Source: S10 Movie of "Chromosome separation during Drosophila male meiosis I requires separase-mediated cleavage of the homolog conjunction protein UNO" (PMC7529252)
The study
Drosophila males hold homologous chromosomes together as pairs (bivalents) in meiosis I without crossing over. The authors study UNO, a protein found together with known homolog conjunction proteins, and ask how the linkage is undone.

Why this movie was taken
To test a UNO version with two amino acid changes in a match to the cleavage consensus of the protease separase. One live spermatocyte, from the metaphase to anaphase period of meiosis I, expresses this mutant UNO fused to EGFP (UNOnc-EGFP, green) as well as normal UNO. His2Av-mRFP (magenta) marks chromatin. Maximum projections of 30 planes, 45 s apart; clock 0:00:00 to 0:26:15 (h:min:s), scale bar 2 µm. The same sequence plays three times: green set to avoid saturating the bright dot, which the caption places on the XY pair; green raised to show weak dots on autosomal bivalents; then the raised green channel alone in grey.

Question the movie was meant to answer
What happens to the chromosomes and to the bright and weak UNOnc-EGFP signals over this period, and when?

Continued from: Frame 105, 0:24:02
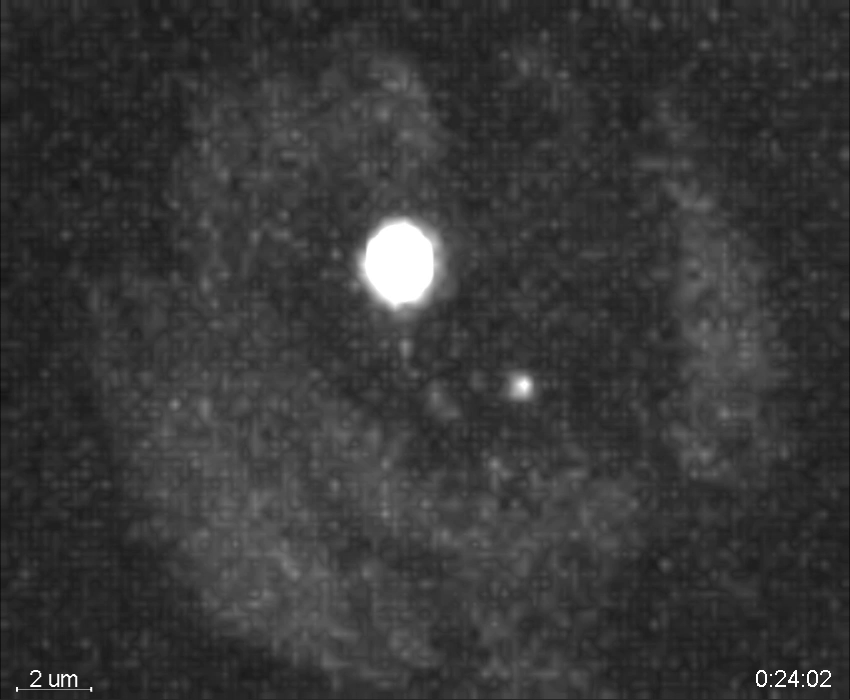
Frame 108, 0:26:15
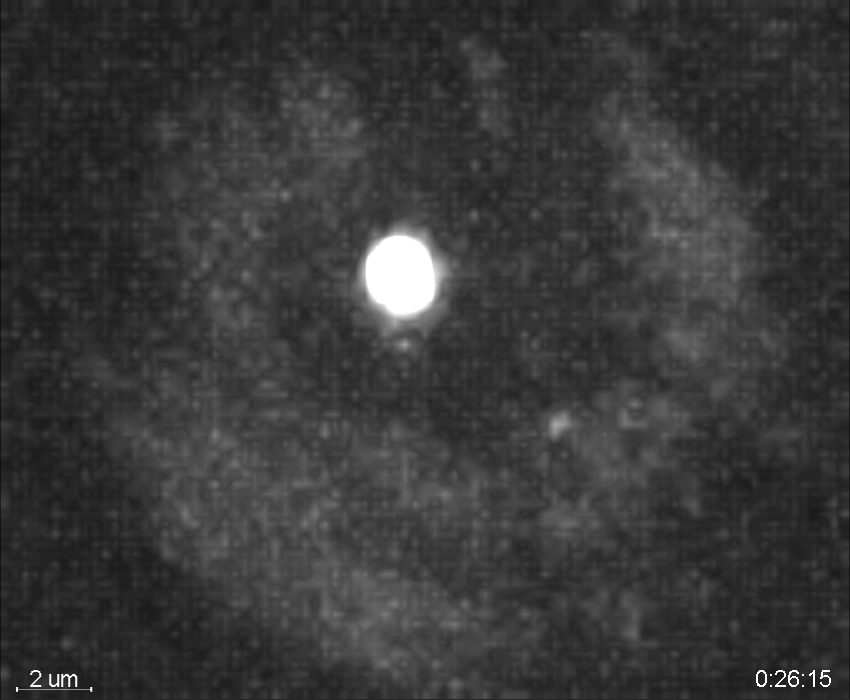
The small, bright UNOnc-EGFP body again becomes drawn out as anaphase proceeds, as conjunction material under tension would. It is still compact at clock 0:24:47, about 4.8 µm from the XY focus. By 0:25:31 it has become a beaded streak roughly 1.6 µm long, and at 0:26:15 a dimmer spot remains about 5.7 µm from XY. In the previous pass the streak ran from one autosomal clump into the gap before the farthest mass, so separating homologs may have drawn it out until its near end thinned or let go. A second site coming into view could mimic this. In the study's other film of UNOnc-EGFP beside normal UNO, a similar small body travels on the outer side of one separated chromosome set, where it cannot be linking homologs, so its identity stays open. The faint autosomal patch is lost after 0:24:47, while a speck about 2 µm from XY comes and goes.

The XY focus is still single when the movie ends, about four minutes after the chromatin split. In other work MNM and SNM normally disappear from all bivalents at anaphase I (PMC6538143), so this persistence fits UNOnc resisting separase despite normal UNO. Sparse autosomal links yield, by force or partial cutting; the abundant XY material does not.

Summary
Male Drosophila homologs, lacking crossovers, are held by conjunction proteins while the spindle pulls their centromeres toward opposite poles. In this spermatocyte, the bivalents began apart, gathered over about the first five minutes and moved together into the presumed spindle region by 0:08:20. They remained grouped until about 0:21, with lobes stretching and recoiling between about 0:11 and 0:15:42, probably under fluctuating spindle tension. UNOnc-EGFP stayed abundant at XY and sparse on autosomes, as expected while homologs are linked.

Anaphase I began between about 0:21:20 and 0:21:50. The His2Av-mRFP group broke into unequal masses, spread over 6 to 7 µm by 0:25:46. Autosomal UNOnc-EGFP dimmed and stretched, leaving only traces by 0:24:32. A separate small body became streaked at 0:25:31 and dimmer by 0:26:15. The XY focus remained single throughout, with chromatin on both sides. Known biology makes separase activation the likely trigger, but neither separase nor the spindle is labelled.

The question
The bright XY signal clearly persists from 0:00:00 to 0:26:15 without splitting, about four minutes after the chromatin separated (by 0:22:05), and its summed signal does not fall in anaphase. The weak autosomal dots persist through metaphase (0:08:20, 0:13:44), outlast anaphase onset, then thin and largely disappear from 0:21:50 to 0:24:47 as chromatin separates. A speck near XY and the small body's remnant are still present at 0:26:15.

In the study's film of normal UNO-EGFP, also with normal untagged UNO present, the XY focus vanishes within one 45 s step as the chromosomes part. In its other film of UNOnc-EGFP with normal UNO, autosomes separate while a bright, undivided XY bivalent lags between them. Together these support the altered site being needed to remove UNO and release X from Y. Later work reports that UNO includes a site cut by separase and that replacing this site blocks rapid UNO loss and homolog separation (PMC9767379). This movie alone does not show cleavage and cannot tell whether the autosomal links are cut through their normal UNO, dispersed or pulled apart. Which homologs segregated is unclear.

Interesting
1. The small, bright body follows a chromatin arm, then becomes a streak in the gap between two separating masses. It may be conjunction material under tension, but a similar body in the study's other UNOnc film rides outside one separated set, where it links nothing (moderately sure of attachment, unsure of identity). Label MNM or SNM and locus-specific DNA, and image faster.

2. The XY pair lies near one end of the spread chromatin at 0:25:46, although a balanced, tethered bivalent should stay near the spindle middle, as it first does in the other UNOnc film before ending beside one set. X and Y may be drifting to one pole together, or the spindle may be tilted (low confidence). Label tubulin and centromeres, follow to telophase in 3D, and score sperm for XY nondisjunction.

3. The autosomal arm extends and recoils in metaphase while XY-to-dot distance stays near 2 µm. Chromatin may stretch elastically while conjunction sites hold (moderate to low confidence, as tilting could mimic it). Track centromeres in 3D, then sever kinetochore fibres by laser or depolymerise microtubules; tension-driven stretch should relax.

